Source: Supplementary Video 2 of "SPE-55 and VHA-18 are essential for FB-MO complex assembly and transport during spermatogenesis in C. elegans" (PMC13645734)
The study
The authors study spe-55, a gene for a casein-like kinase, in making sperm and in sperm activation, the step in which round spermatids become crawling, amoeboid spermatozoa. They compare mutant and control worms.

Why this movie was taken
To look at sperm activation inside the living male. It shows a spe-55;swm-1;him-5 male (spe-55 allele ibp107, a frameshift). swm-1 males lack an inhibitor of activation, so sperm can be activated too early, while still in the male; him-5 supplies many males. The matching control, swm-1;him-5, is in a separate movie. Green is GFP::NKB-2, a subunit of the Na+/K+ ATPase, normally spread over the plasma membrane of spermatocytes and spermatids and known to move into fused membranous organelles during activation. Green is overlaid on a grey transmitted-light image, in one panel. The filmed region includes the seminal vesicle, where sperm are stored. The printed clock runs from 00:00 to 03:10 (probably min:s; unit not stated). Scale bar 10 µm.

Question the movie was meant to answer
In a male lacking spe-55, how is GFP::NKB-2 distributed in the sperm in the seminal vesicle, and do these sperm move?

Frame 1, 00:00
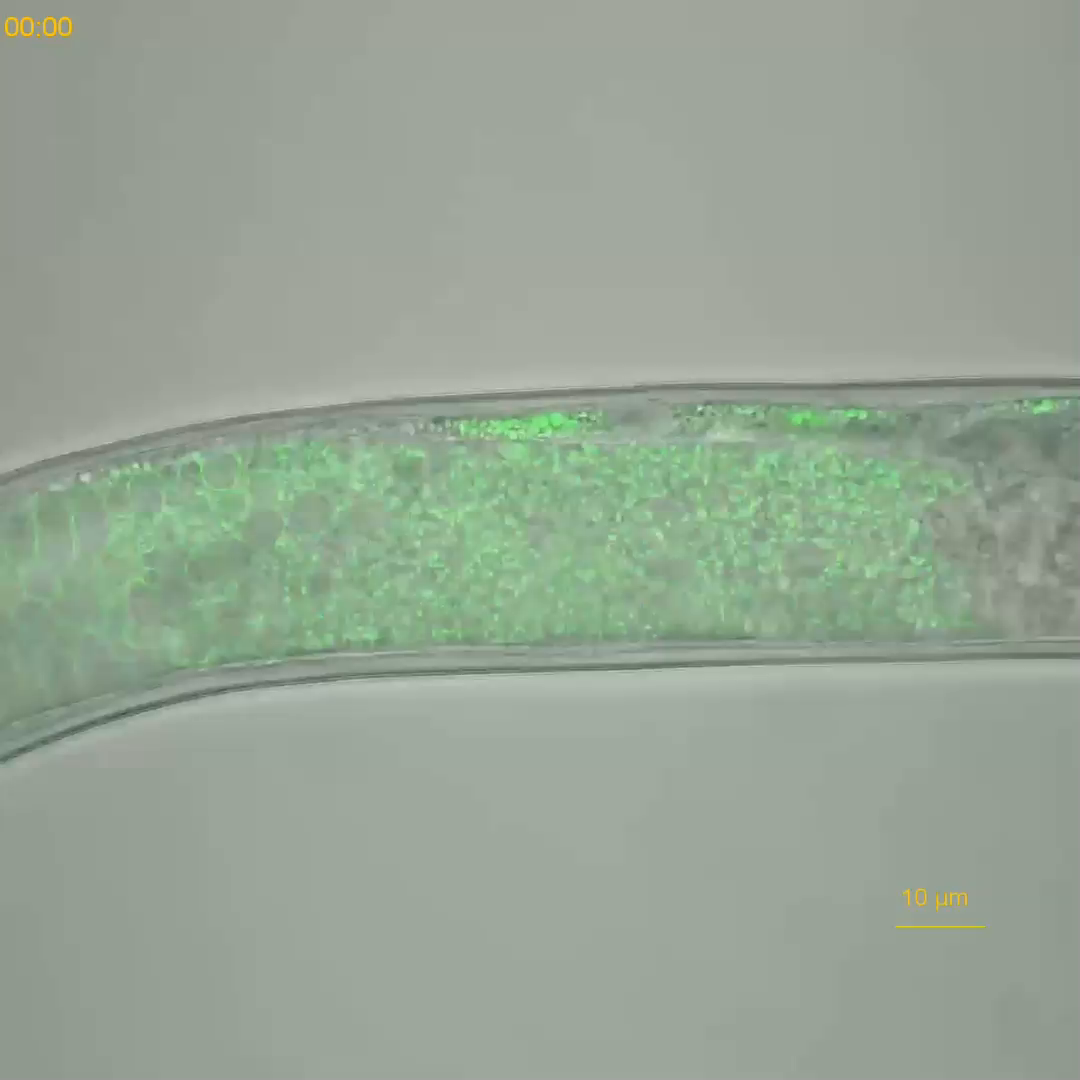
The male germ line here works as a production line. Spermatocytes divide by meiosis, bud off small round spermatids, and pass them to the seminal vesicle, which stores them until mating. Normally these spermatids stay quiescent, with GFP::NKB-2 spread around the plasma membrane. Activation fuses the membranous organelles with the surface, draws NKB-2 to the fusion pores [PMC10136096], and builds a crawling pseudopod driven by the sperm-specific MSP cytoskeleton. The seminal fluid protease TRY-5 triggers this after transfer, and SWM-1 restrains it inside the male [PMC3219595]. Without SWM-1, the stored sperm meet the activating signal early, so this male tests whether sperm lacking SPE-55 can respond to it.

At the start, larger cells at one end of the gonad, probably spermatocytes, carry NKB-2 as continuous outlines. Further along, the vesicle is packed with sperm, and NKB-2 there looks patchy and broken up rather than drawn as clean rings around each cell. That would fit a shift into fused organelles, but this opening image is too smeared to resolve single spots, and tight packing with overlapping membranes could also look patchy. The store ends at unlabelled granular tissue, probably the vas deferens. The very bright granules beside the gonad are probably gut-granule autofluorescence, not sperm. One frame cannot show whether the sperm crawl, so motility remains open.

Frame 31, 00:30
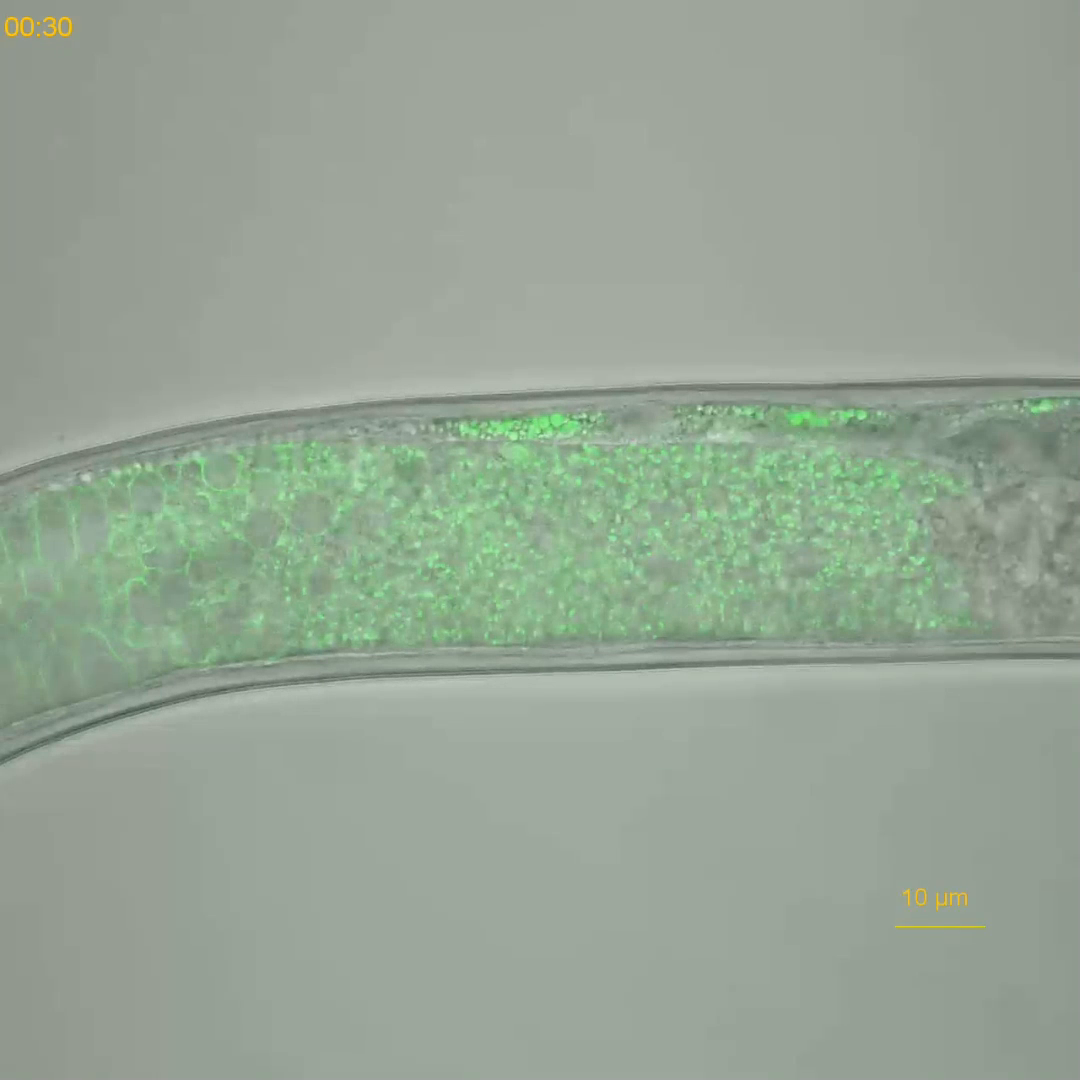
The stored sperm hold their places rather than crawl. The vesicle's contents keep the same arrangement for 30 seconds, and the border with the probable vas deferens does not shift. In other work, C. elegans spermatozoa crawl several micrometres or more per minute, so freely crawling cells should have moved by about a cell's width. Small pseudopod movements, or cells moving within the tight packing, could still be missed.

NKB-2 remains in discrete spots across the vesicle, while the probable spermatocytes in the same view keep thin, continuous outlines. That contrast makes packing alone a weaker explanation for the patchiness. The spots look crisper now, but fine detail sharpens across the whole image, so this is not evidence of new clustering. Possibly these sperm have fused their membranous organelles without becoming motile, which would mean activation is incomplete. NKB-2 misplaced by the mutation without fusion could look the same.

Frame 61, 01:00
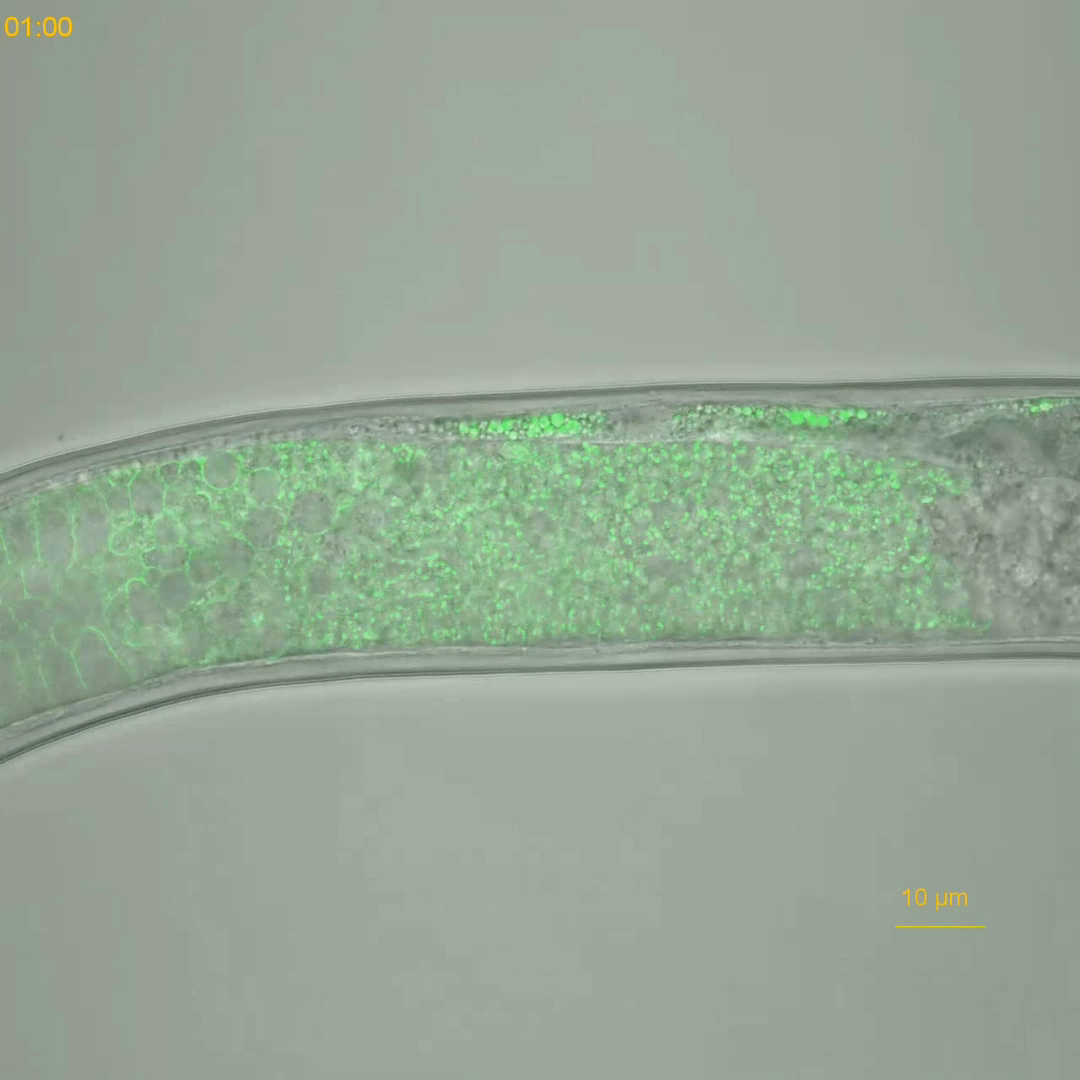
The stored sperm still do not crawl. After a full minute the vesicle's contents hold their arrangement, no sperm enter the probable vas deferens, and the few gaps between NKB-2 spots stay where they were. This strengthens the case against sustained crawling, though it cannot show whether individual sperm have short, stationary pseudopods.

NKB-2 stays in spots with no visible progression, so whatever redistributed it probably happened before filming. Slightly sharper focus now helps at the junction between the probable spermatocytes and the store: large round cells with thin, continuous NKB-2 outlines lie right beside spot-filled material. The change in pattern therefore falls close to where spermatids should form. Either new spermatids fuse their membranous organelles soon after budding, as early activation without SWM-1 could allow, or loss of SPE-55 alters NKB-2 placement as they form. NKB-2 alone cannot separate these.

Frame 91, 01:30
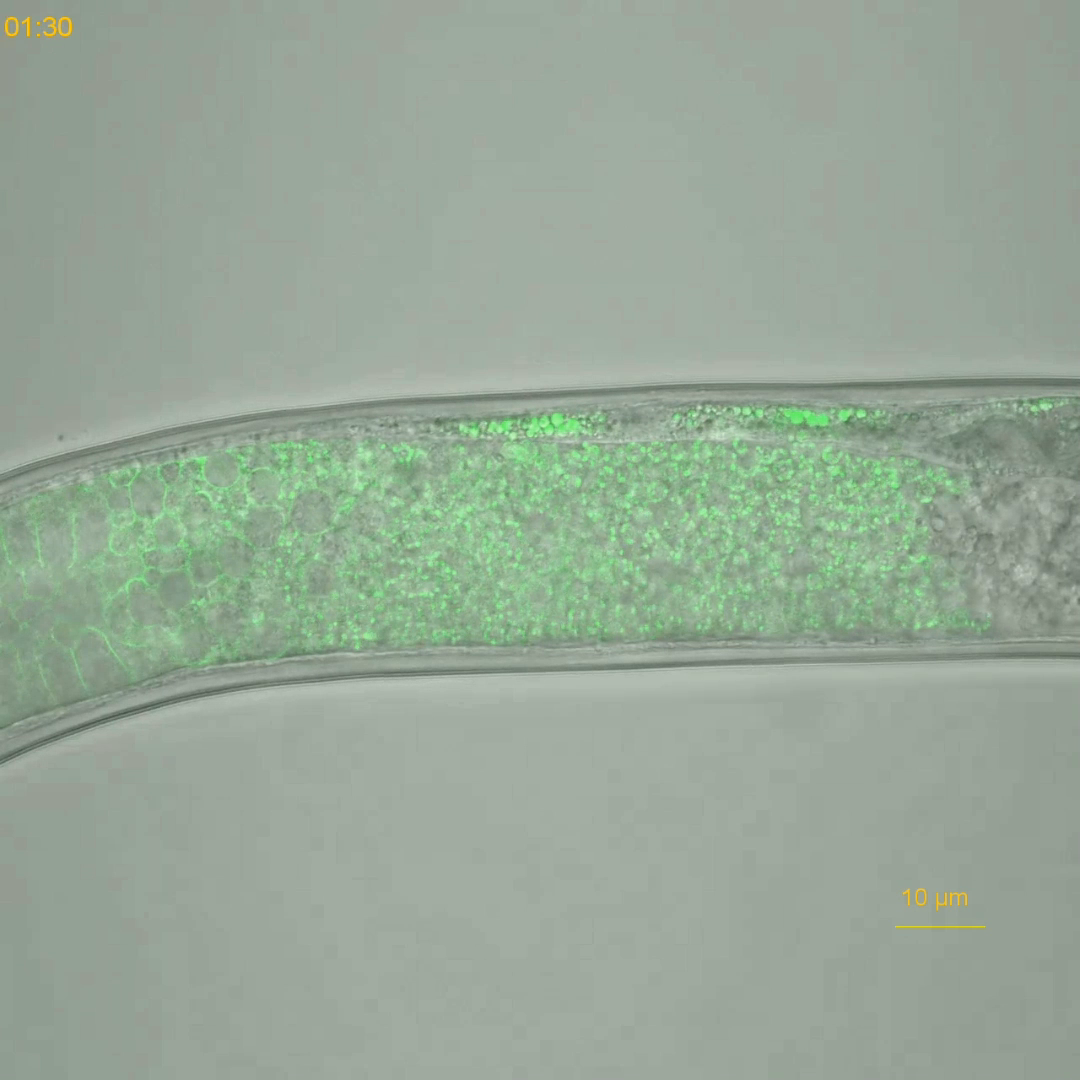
The stored sperm still do not crawl after 90 seconds. The vesicle's edge against the probable vas deferens stays put, and persistent gaps among the sperm neither close nor travel. Individual spots do change, but the probable spermatocyte outlines sharpen and fade as well, so slight focal drift explains this better than sperm rearranging.

The new focal plane shows that near the vas deferens end, some NKB-2 spots sit along small curved arcs and partial rings, perhaps sperm edges. The spots are roughly a micrometre or less across, about the size known for membranous organelles. NKB-2 concentrated at sites on the sperm surface would fit organelles that have fused there. Remaining plasma membrane label cut at an angle could also give arcs, so fusion is likely but not proven. No pseudopods can be resolved, so the block could lie in building them or in using them to crawl.

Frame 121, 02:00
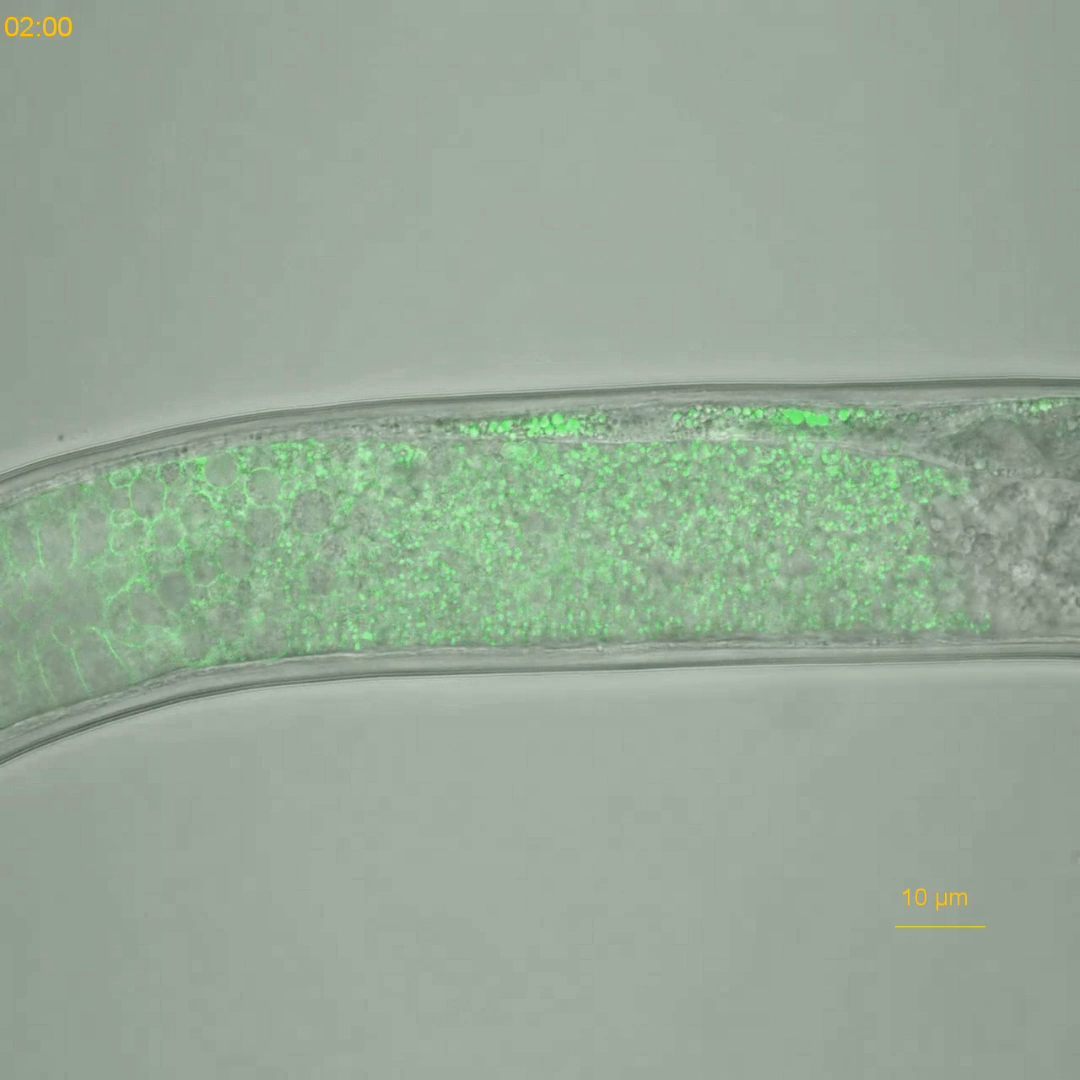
Some stored sperm appear to carry NKB-2 on one side of the cell, and they remain stationary at two minutes. Beside the gonad wall near the vas deferens end, label forms a C-shaped arc about 2.3 µm across by the printed bar, open on one side, which keeps its place and orientation for the whole 30 seconds. A crawling cell, or one being pushed by crawling neighbours, should have shifted or turned. Small differences among the finer spots still fit slight focal change.

The lopsided arrangement is informative. In normal activation the fused organelles gather in the cell body, opposite the pseudopod, so a crescent of NKB-2 suggests a cell that has begun to polarise. In the companion swm-1;him-5 control, sperm carry similar crescents of about the same measured size, some with a bare lobe opposite the label that is probably a pseudopod, and individual cells shift and change shape between images. Here no such lobe can be resolved. One possibility is that organelles have fused on one side but the MSP cytoskeleton does not drive movement. The arc could still be several fused organelles side by side, or plasma membrane in partial section.

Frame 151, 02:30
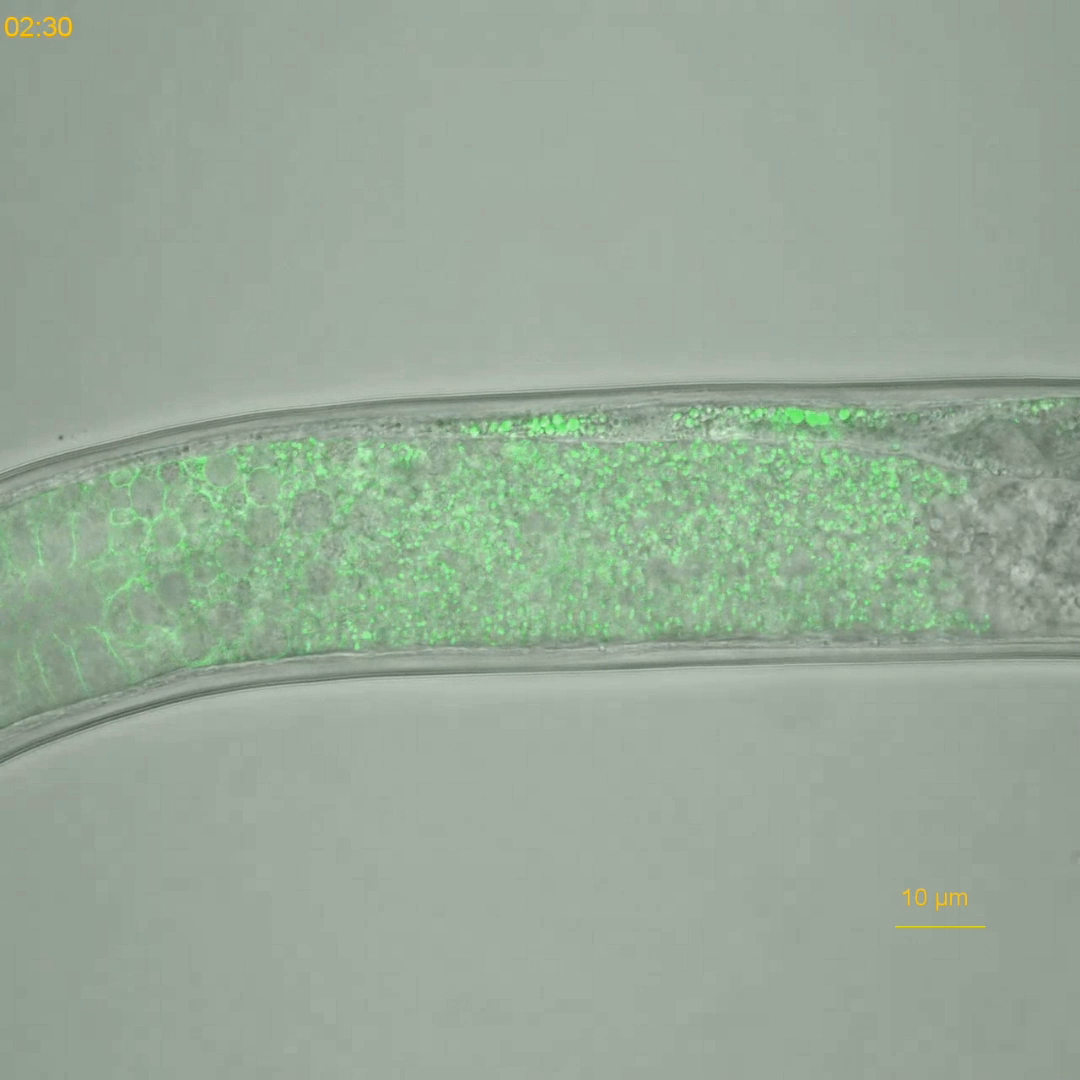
The stored sperm still show no crawling at two and a half minutes, and NKB-2 stays in spots, crescents and partial rings. The C-shaped arc near the gonad wall keeps its place, the gaps persist, and no sperm cross into the probable vas deferens. The sperm nearest that end do slide a few tenths of a micrometre toward the spermatocytes over the recording so far, but the unlabelled vas deferens tissue slides with them, slightly further. That is the whole tissue settling, not cells crawling, which in the hermaphrodite uterus runs at several micrometres per minute [PMC5490939].

The persistence fits a stable arrest. Activation in culture takes minutes, so this recording alone could miss a slow transition, but sperm stored without SWM-1 have probably been exposed to the activating signal since long before filming. If the organelles have fused, SPE-55 may be needed for the MSP-driven part of activation, though tight packing or the way the worm was immobilised could also restrain the cells.

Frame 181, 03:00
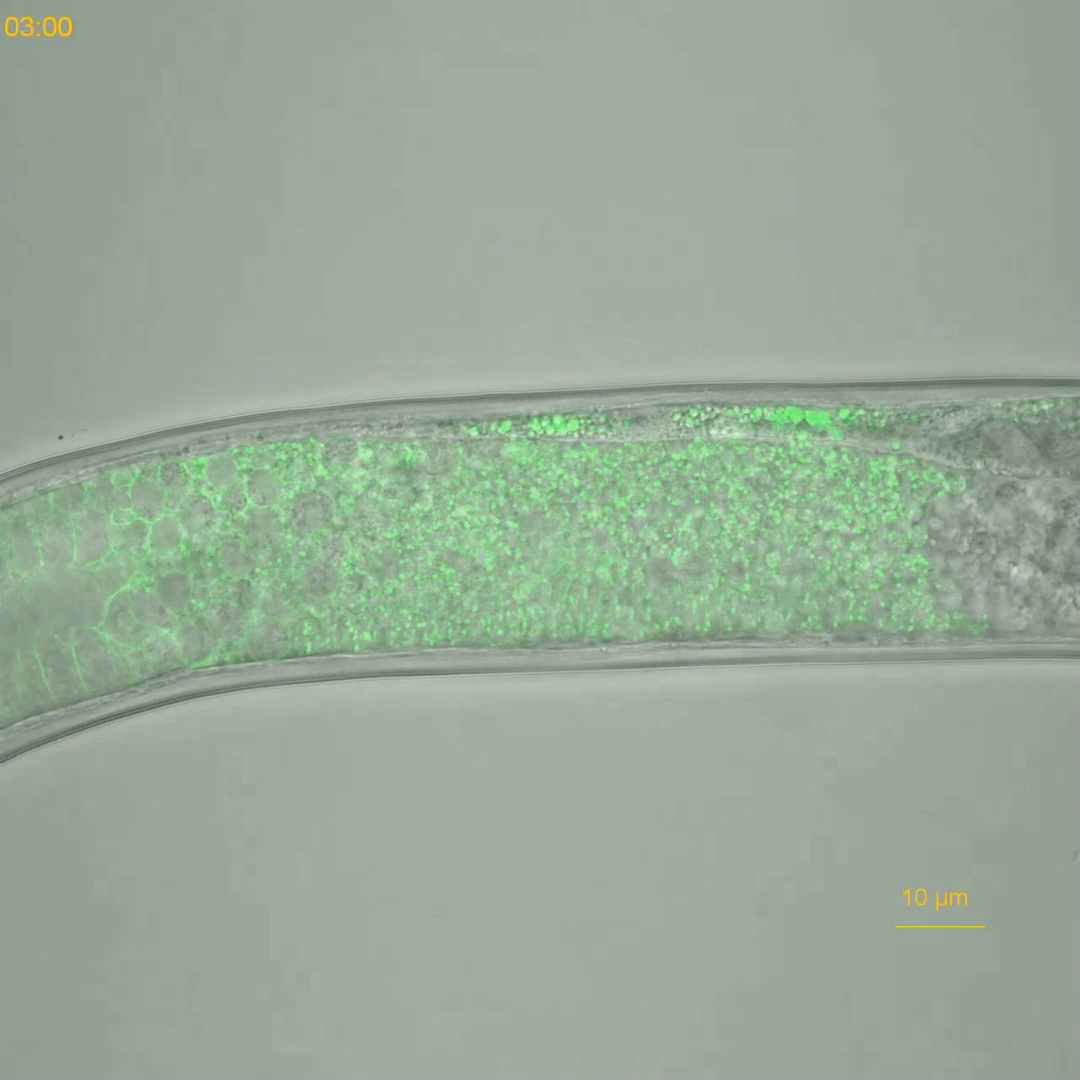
The stored sperm stay put through three minutes, so a lasting failure to crawl is now the best-supported answer to the motility question. The larger gaps in the NKB-2 label, including the broad one deep in the vesicle, neither fill nor travel, and the edge against the probable vas deferens holds to within a micrometre. The C-shaped arc near the gonad wall now looks more filled in, but it has not left its place. At the junction, some large round cells lose part of their NKB-2 outline while their bodies stay put, and spots show between them. Both changes point to a slowly shifting focal plane rather than to NKB-2 moving within cells. Local jostling or short-lived pseudopods below this resolution remain possible.

NKB-2 in the sperm shows no return to even outlines. If the spots mark fused membranous organelles, the sperm have at least begun the secretory part of activation, though how many organelles fused cannot be counted here, and they lack effective MSP-driven crawling. The two can come apart: sperm lacking another kinase, SPE-60, fuse their organelles yet make poor pseudopods and do not move [PMC12436626]. NKB-2 held in unfused organelles would also look punctate and stable, so a fusion marker and a view of MSP or pseudopods in isolated sperm are needed.

